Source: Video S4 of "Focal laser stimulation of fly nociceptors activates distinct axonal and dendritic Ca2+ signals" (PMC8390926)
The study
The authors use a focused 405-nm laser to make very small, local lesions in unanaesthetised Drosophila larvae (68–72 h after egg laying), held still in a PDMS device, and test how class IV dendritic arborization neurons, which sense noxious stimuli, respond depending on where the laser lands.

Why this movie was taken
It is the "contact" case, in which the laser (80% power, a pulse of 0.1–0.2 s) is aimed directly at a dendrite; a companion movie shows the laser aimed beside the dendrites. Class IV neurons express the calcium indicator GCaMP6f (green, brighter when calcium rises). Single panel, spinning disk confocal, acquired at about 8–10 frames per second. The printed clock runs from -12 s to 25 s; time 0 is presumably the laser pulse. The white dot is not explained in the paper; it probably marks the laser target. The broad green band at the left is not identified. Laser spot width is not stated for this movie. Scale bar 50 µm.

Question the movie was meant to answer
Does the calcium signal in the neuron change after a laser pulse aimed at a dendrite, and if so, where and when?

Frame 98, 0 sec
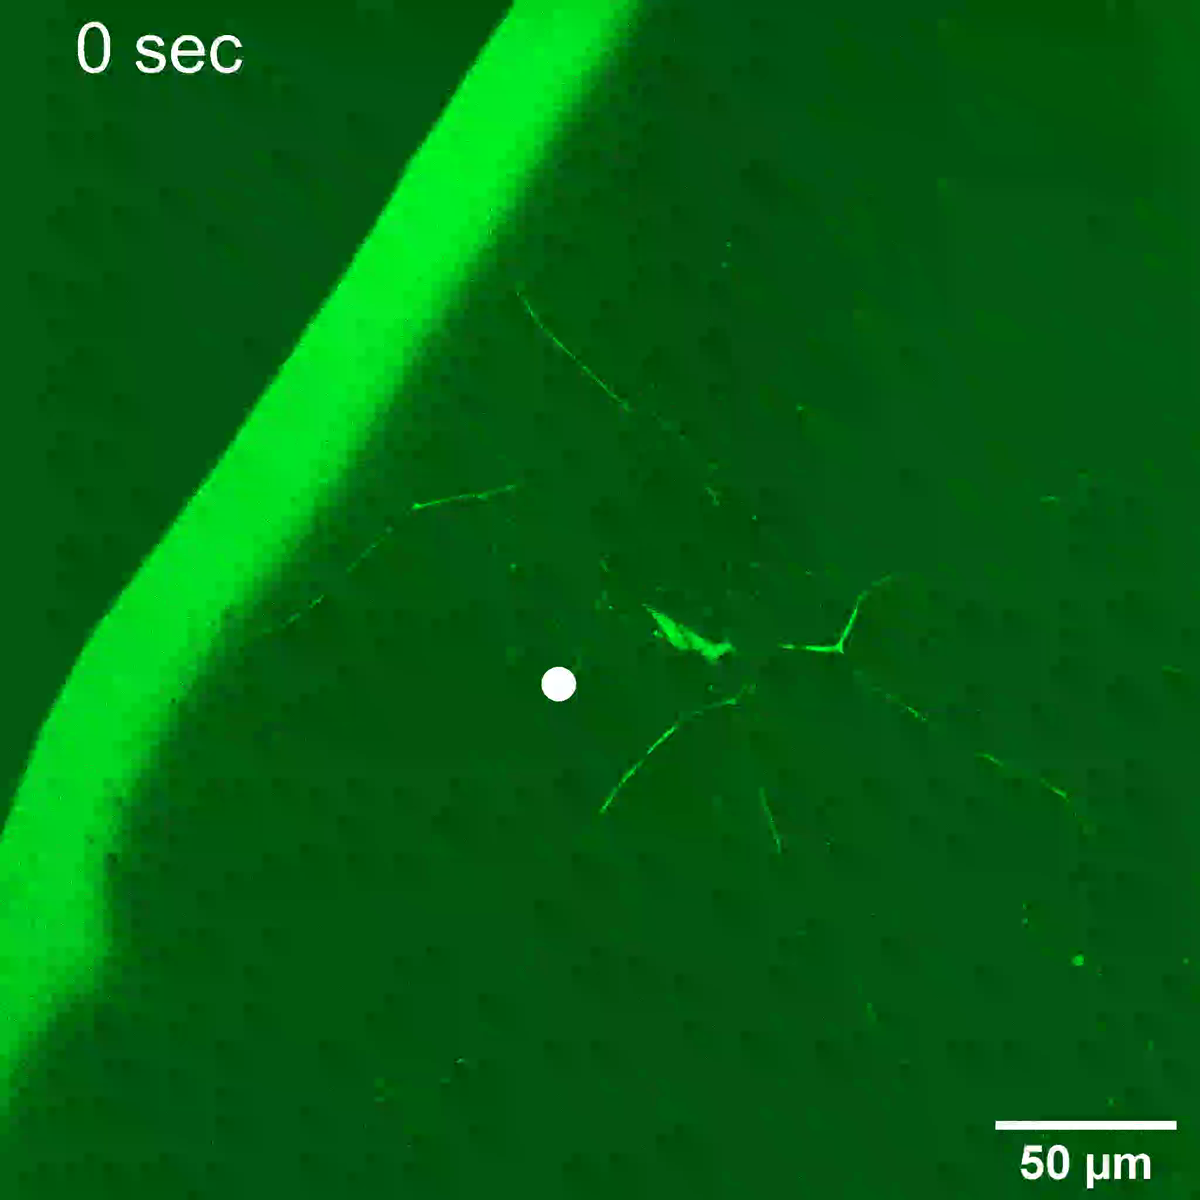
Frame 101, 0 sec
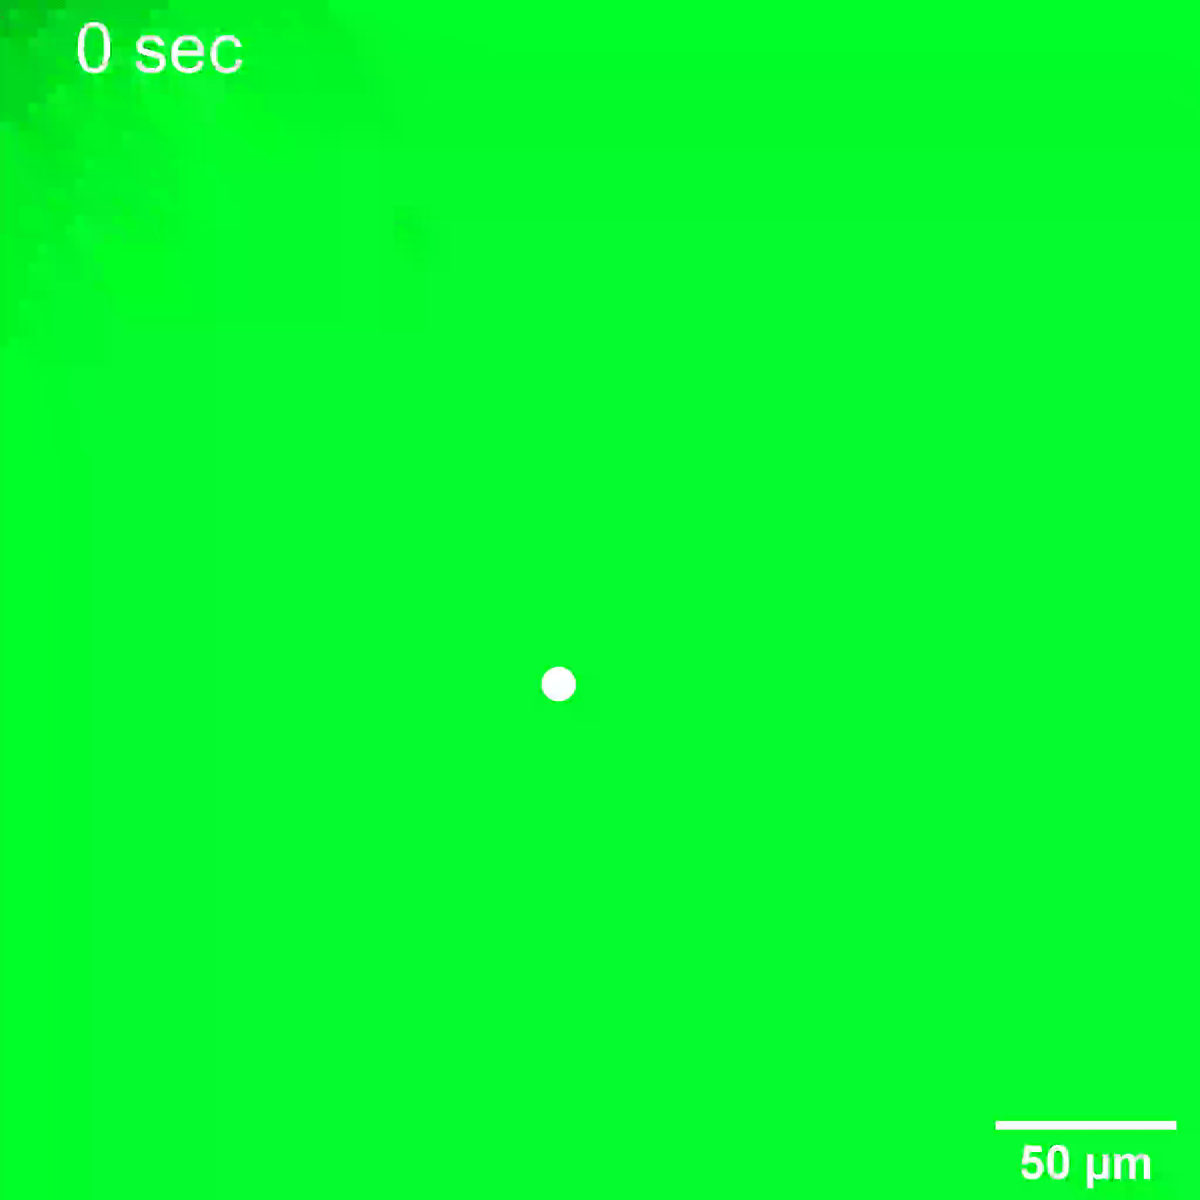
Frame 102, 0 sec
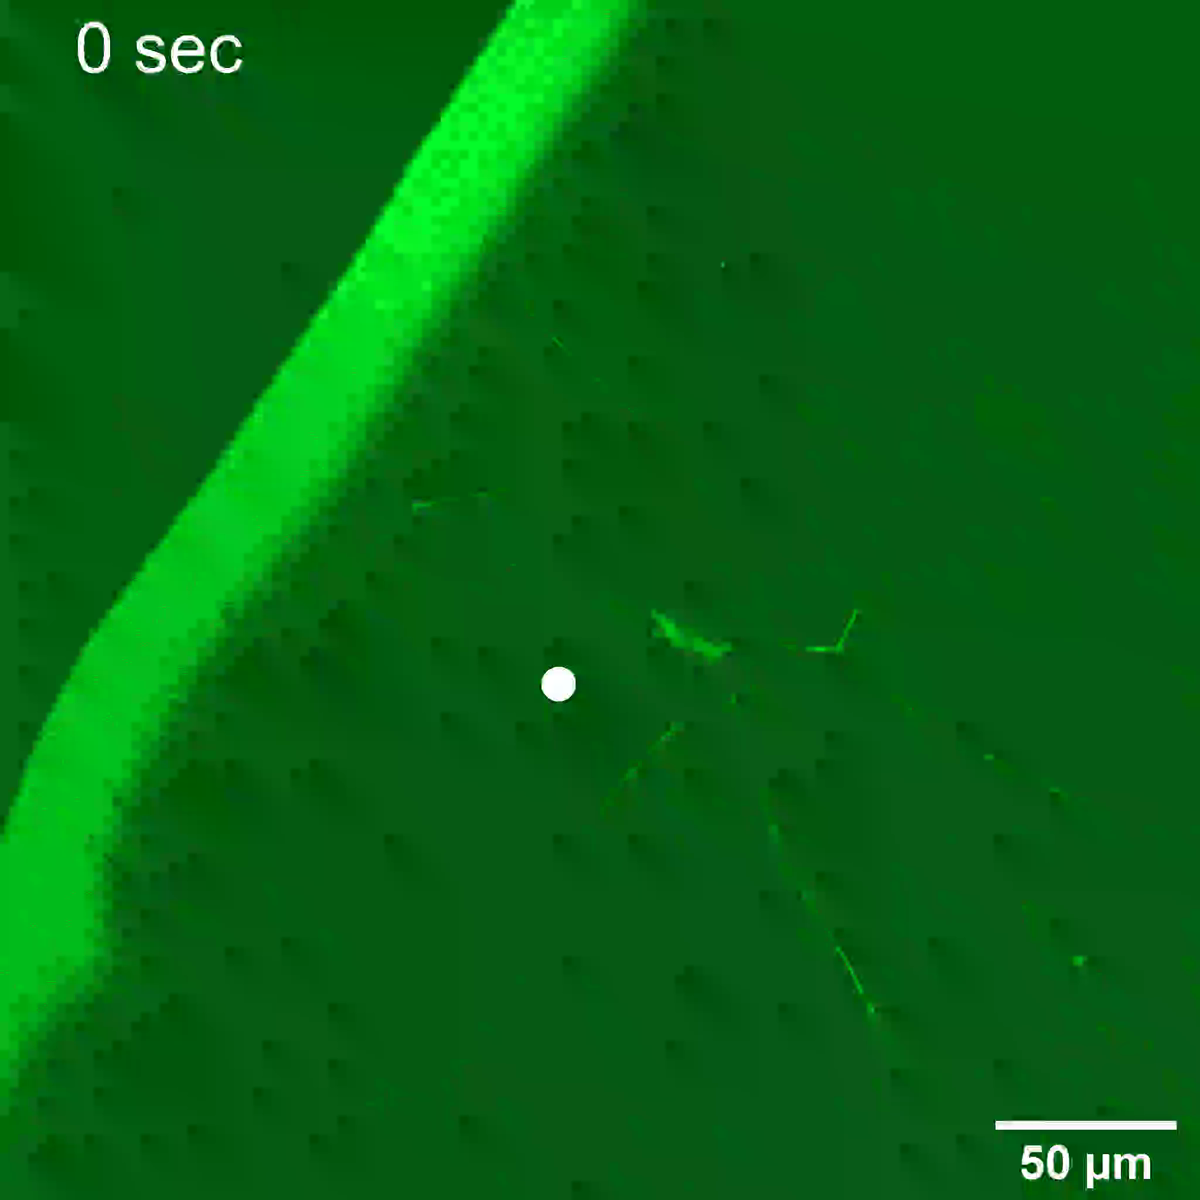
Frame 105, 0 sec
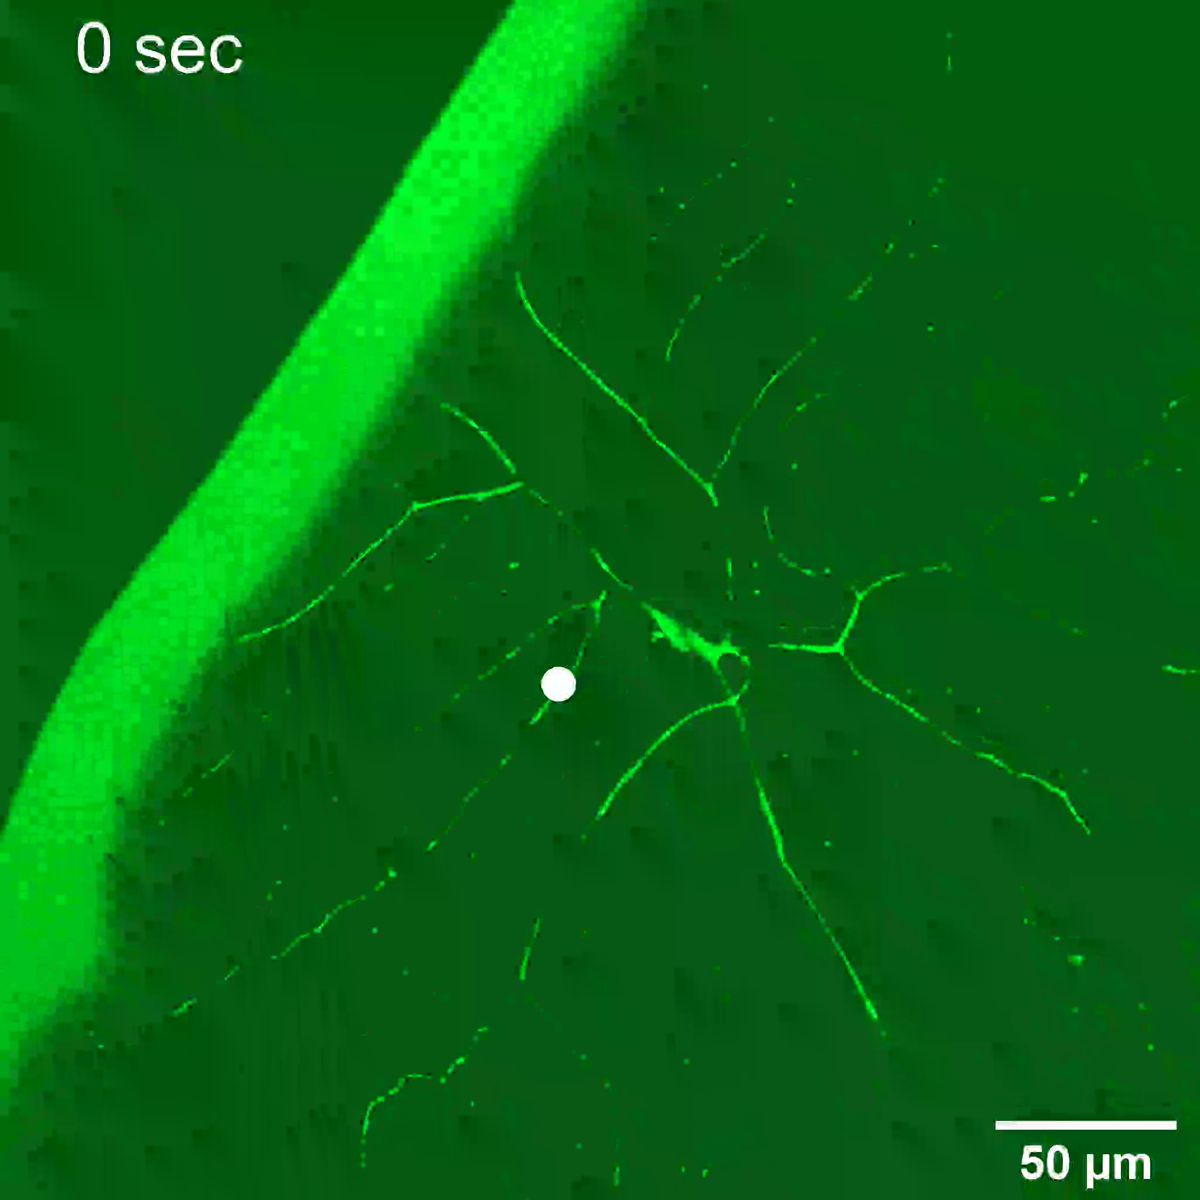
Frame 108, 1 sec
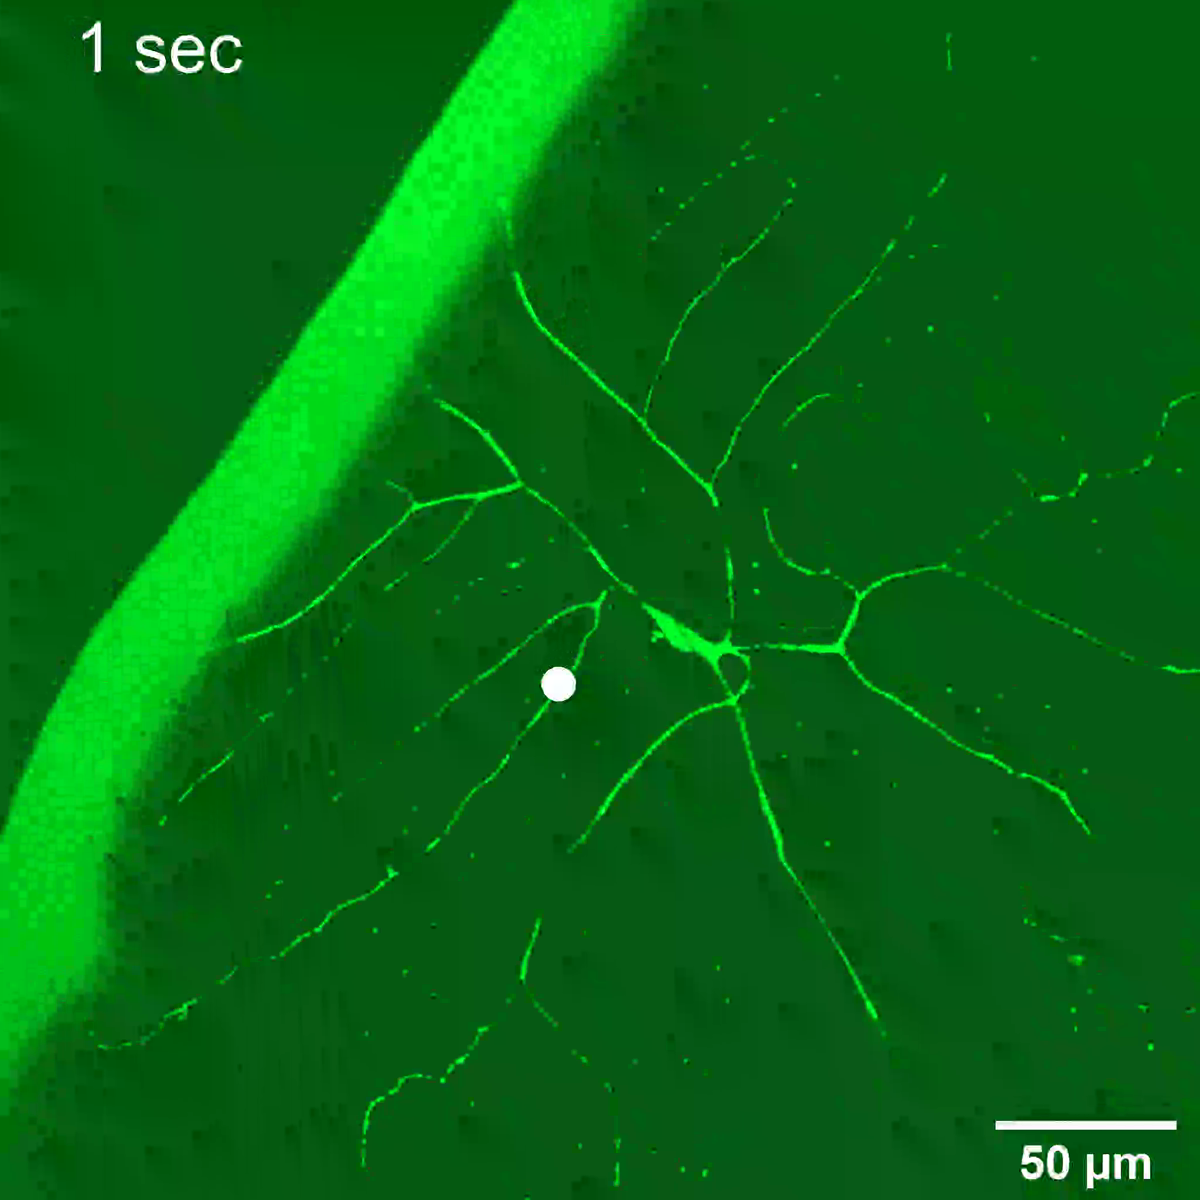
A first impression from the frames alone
The probable axon lights up before any dendrite, including the one that was hit. Seen: in the first two frames shown after the flash (102 and 103) the outer part of the straight process is clearly visible, though nearly invisible at rest, while the soma and dendrites are no brighter than before. The dendrites are bright by frame 105. Inference: the first visible calcium response is far from the wound, so an electrical signal probably reached the axon before dendritic calcium channels were engaged. The axon may have a lower threshold, with the dendrites needing stronger or back-propagating depolarization. This would make two output levels possible: axon alone for a near miss, axon plus dendrites for contact, as my notes on the companion movie suggest. Flash recovery hides the true onset.

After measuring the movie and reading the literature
Axon lights up before dendrites after dendrite wound
In one filmed fly-larva pain-sensing nerve cell, a laser hit on a dendrite made calcium rise visibly in the outer axon about a quarter to a third of a second before the dendrites, an order that the source paper already reports and draws.

In one cell and one laser pulse, a pain neuron hit on a dendrite brightens first in its outer axon. The lead was not seen in 3 of 3 other whole-cell-response movies that could be examined, and the mechanism cannot be tested from these films. The order itself is already the paper's conclusion.

The flash occupies frame 101. About 0.12 s later, in frame 102, the segment 72-84 um along the straight process has risen from almost nothing to 58% of its early plateau; by frame 103 the stretch from 48 to 96 um is at 59-74%. Soma and nearly all measured dendrites are at or below rest, and the struck branch is dark. Dendrites rise together at frame 105. The lead is about 0.25-0.37 s. The inner axon does not clearly lead, which narrows the first reader's claim.

Compression is the main threat. Frames after the flash are predicted from it, so soma and dendrites are drawn too dim, and dendrite onset may be hidden for a frame or two. The non-contact movie has the same flash and refresh pattern and its axon stays dark until 104-105, so the early axon is not a ghost. By frame 104 the outer axon is at 70-80% while dendrites are mostly below 20%.

Evidence against generality: S5 rises everywhere at 104, S6 everywhere at 102, and S2 together by 102-103. Axons there are unlabelled. In Figure 5 the axon and dendrite latencies at 80% power, the setting used here, do not differ significantly, and narrow-beam response rates do not show a uniformly more sensitive axon.

In the paper, Figure 2 marks this process as the axon, the abstract says axonal responses are faster, the Results give a dendritic delay of at least 500 ms, and Figure 7A draws axon first, then whole cell. The Discussion offers the same threshold idea and argues against back-propagation driving the dendrites. I put that explanation at 65%. It is an inference: calcium order was seen, voltage and channels were not.

The only detail I did not find in the paper is that brightness advances along this axon from outside towards the soma over about three frames, with the outer part also first in the non-contact pulse. That is two pulses, apparently in one cell, with compression, resting brightness and focus as unexcluded causes; I give it 0.2. Uncompressed frames with an axon marker would settle it.

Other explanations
1. Released molecules from damaged neighbours drive the early axon signal and direct damage the later dendritic one. The authors allow both pathways to reach the axon. In S3 the outer axon first rises at 104-105, against 102 in S4: mild evidence against, from one pair of trials, and a smaller response crosses visibility later. The paper says axon latencies are similar in both conditions, which counts against my S3/S4 difference being general. About 15%.
2. Indicator, thickness or resting-brightness effect: the dark outer axon reveals a small rise sooner than already bright thick processes. Other dark-at-rest processes, including the targeted branch, stay dark until 105, which argues against it alone. About 12%.
3. Codec recovery hides a simultaneous dendrite rise. It under-draws soma and dendrites at 102-103, but by 104 the outer axon is at 0.7-0.8 while dendrites are mostly below 0.2, and S3 with the same coding shows no ghost axon. About 5%.
4. Spontaneous axon event coinciding with the pulse. Fig. 2B shows spontaneous bumps, but the outer axon is dark through frame 100. About 3%.
5. The process is a dendrite. Effectively excluded by the authors' ROI label, not by an independent marker.

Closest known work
PMC8390926 (source, opened): nearest known result; same movie, same axon-before-dendrite order with population latencies, same mechanism. What is left is only the order within the axon.
PMC4786431 (Terada et al. 2016, opened in passages): class IV dendritic calcium transients and burst-and-pause firing to heat depend on L-type channels; axon-bundle spikes lag soma spikes, so early outer-axon calcium need not mean spikes start there. Different: heat, and no axon-versus-dendrite calcium onset in the passages read.
PMC11379402 (2024, opened in passages): laser dendrite severing raises soma calcium through L- and T-type channels; about 0.55 frames per second, so onset order cannot be tested.
PMC5221759 (abstract in search only, not opened): axon-initiated spikes can fail to activate the soma in pyramidal cells.

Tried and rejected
Hand-drawn paths in S4 missed the dendrites, and the outer axon in part, so a check's S4 rows are not used as evidence except as noted; replaced by ridge-traced paths. S4 masks placed on S3 gave nothing because the field had shifted; redone with S3's own mask and path. The box near the white dot and the S5 soma box are dominated by the dot and were ignored. Thin path segments with no usable signal were ignored. Flash ghost as the source of the early axon was rejected using S3. Looking for a repeat in S2 found no resolved lead.

